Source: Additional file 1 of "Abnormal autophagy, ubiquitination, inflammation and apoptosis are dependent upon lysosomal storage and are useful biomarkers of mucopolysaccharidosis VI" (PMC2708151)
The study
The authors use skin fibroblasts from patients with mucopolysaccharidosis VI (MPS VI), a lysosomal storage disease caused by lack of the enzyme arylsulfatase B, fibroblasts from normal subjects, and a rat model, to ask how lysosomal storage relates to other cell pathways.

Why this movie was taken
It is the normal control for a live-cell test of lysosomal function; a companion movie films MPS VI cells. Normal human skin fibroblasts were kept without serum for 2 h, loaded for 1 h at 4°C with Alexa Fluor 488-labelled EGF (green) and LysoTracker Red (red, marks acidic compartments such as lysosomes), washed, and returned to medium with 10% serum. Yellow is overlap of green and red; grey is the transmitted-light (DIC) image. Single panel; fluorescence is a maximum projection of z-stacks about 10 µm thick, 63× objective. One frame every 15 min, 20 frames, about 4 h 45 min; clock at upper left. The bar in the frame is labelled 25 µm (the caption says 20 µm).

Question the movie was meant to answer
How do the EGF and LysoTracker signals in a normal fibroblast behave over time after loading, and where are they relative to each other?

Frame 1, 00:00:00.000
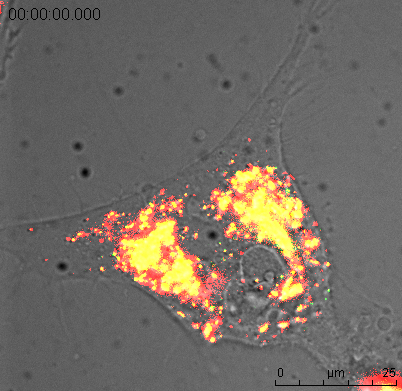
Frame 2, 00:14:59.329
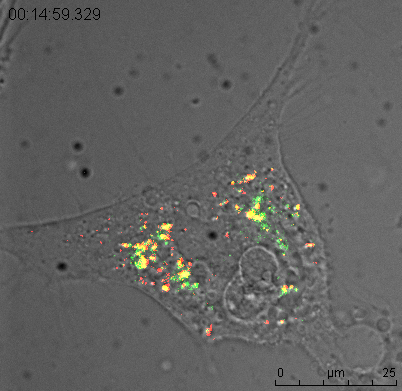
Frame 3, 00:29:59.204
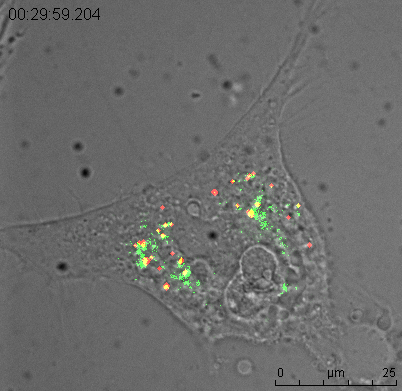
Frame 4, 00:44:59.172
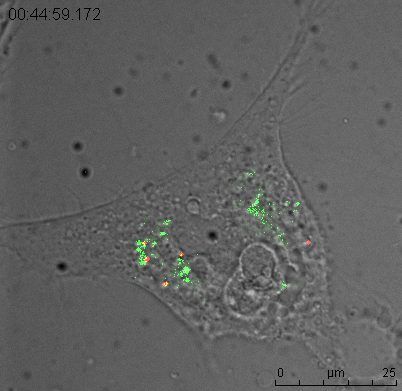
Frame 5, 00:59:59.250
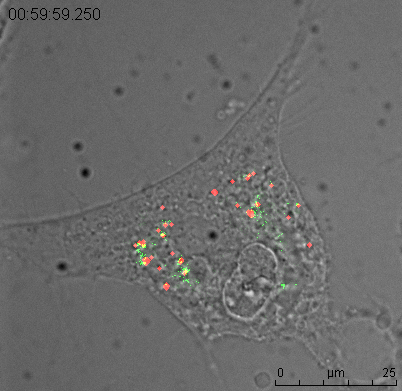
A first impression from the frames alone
EGF and LysoTracker collapse together in the first 15 min, in the neighbour too. Seen: saturated masses of both probes shrink to scattered vesicles in one interval, and the neighbour's LysoTracker signal disappears in the same interval. Established: EGF is lost by proteolysis or recycling, whereas LysoTracker leaks or loses signal when pH rises, so the two need not fall in step. Inference: a shared cause such as bleaching by the first z-stack, a changed gain or threshold, or probe washout may account for much of the largest apparent clearance step. A real, rapid alkalinisation on return to warm serum medium could also cause LysoTracker loss.

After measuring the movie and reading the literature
First big signal drop is probably imaging-driven
In the one normal cell filmed, and its neighbour, both dyes' displayed areas fall six- to tenfold or vanish in 15 minutes, but the colour is clipped to nearly on/off and the decisive control is missing, so the step cannot be read as lysosomal clearance or a pH change.

The drop is real in the pixels of one cell. Between 0 and 15 min red area falls from 15,301 to 1,462 px and green from 8,153 to 1,348. One neighbour at the frame edge loses all 660 red pixels. Drift and focus do not account for it.

Its cause is untested. The needed control, a field first lit at 15 min, is absent, as are raw intensities. The neighbour cannot serve: Methods describe wide-field imaging, so it was lit as well.

What can be said is that the picture exaggerates. Red pixels are clipped to full colour, so a moderate dimming becomes a large loss of area. Survival rises from the edge to the depth of the old masses, 1 to 21% for red and 2 to about 45% for green, as expected if everything dimmed past a limit, though also if dense lysosomal clusters simply last longer. For red, 12.5% of randomly displaced masks are as deep, so this is weak.

Several results go against a simple imaging cause. The control's empty background shows no coloured pixels in 20 of 20 frames, so no gain change is visible there. The MPS VI movie, 0 of 1, does not repeat the joint collapse: red only falls to 0.78. The neighbour lost everything where about 21 px were expected, and 0 of 455 similar target windows did so. A bleb appears beside it, so local damage may add to its loss.

Display instability is seen in the companion movie: background turns red at frame 5 (807 px), and green jumps three- and fourfold without new EGF. In the control, red masks are pixel-identical across 8 of 8 odd frames from 3 to 17 and 8 of 8 even frames from 4 to 18. How that arose is unknown; it does not touch frames 1-2 but means later red is not fresh data.

Biology contributes. Control fibroblasts lose labelled EGF within an hour elsewhere, and Fig. 1F shows normal cells losing it by 120 min, with puncta at 30 and 60. LysoTracker Red is known to bleach under strong light (PMC7254985), and it may leak after washing.

I put imaging plus display at about 55% as main cause. Alkalinisation is not supported but not measured. Nothing new for biology remains; the useful result is a caution about using this step, or later red frames, as clearance.

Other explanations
1. Real rapid EGF degradation plus coincident LysoTracker loss (18%). For: control fibroblasts lose Alexa-EGF within tens of minutes (PMC9562898). Against: fixed NR cells in Fig. 1F still show puncta at T30 and T60 (by eye, 1-2 cells per panel, no 15 min point); green remains in the movie too at 30-45 min, so this conflict is soft. Does not explain red.
2. LysoTracker washout or leakage (15% as main cause of red loss). For: dye removed by three PBS washes. Against: does not explain green; MPS VI red persists for hours.
3. Cell damage or blebbing in the neighbour alone, separate from the target's drop (can coexist; for the neighbour about even with 'same cause'). For: round bleb there at frame 2, excess loss. Against: edge-cut, n = 1.
4. Real alkalinisation on return to warm serum (4%). No pH readout; Alexa 488 is largely pH-insensitive here (established), so green is unexplained.
5. Focus or drift (2%): measured and not sufficient.
6. Crosstalk or red-to-green photoconversion of LysoTracker (6%). For: 98.5% of frame-1 green lies inside red despite 4 C loading, and green outlasts red there. Against: Fig. 1F shows EGF signal without LysoTracker. A published photoconversion report is recalled from memory only; two searches did not find it. Untested.

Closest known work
Nearest for the proposed cause, PMC7254985 (opened): LysoTracker Red entirely bleached after 80 s at 100% laser power (15 mW) in HeLa. Same kind of loss; different cell, probe pair, and far stronger light.
Nearest for the biology, PMC2708151 (source, opened): EGF clearance in NR under 2 h.
PMC9562898 (opened): Alexa 555-EGF in control fibroblasts after cold loading rises at 10 min then falls; the movie only falls.
PMC5546484 (opened): HeLa EGFR near periphery at 15 min, perinuclear at 60-120 min, high LysoTracker overlap from 60 min; frame 1 is already perinuclear.
PMC5867146 (opened): LysoTracker Red is a P-glycoprotein substrate.
PMC4341211 (opened): only cites a LysoTracker Red tracking evaluation, not opened.
Left as new: nothing biological; only the documentation that this control movie's display is clipped and its later red masks repeat.

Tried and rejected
Drift, focus and threshold choice. Background noise as evidence of a gain change in the control: looked for, 0 of 20 frames, so that version is not supported there. My earlier claim that the neighbour's loss is only slightly above its dimness: withdrawn, matched test shows excess. Yellow-core share of green as evidence: withdrawn, base rate 98.5%. Neighbour as unirradiated control: rejected by Methods. Camera hot pixels for repeated red spots: unlikely, over 99% lie in the frame-1 red mask, about 10% of the frame. Stage motion: the repeated red masks do not follow DIC jitter. Whole-frame duplication: none found. How the red masks came to repeat is not known; export, rendering or processing could do it. Figure 1F judged by eye.

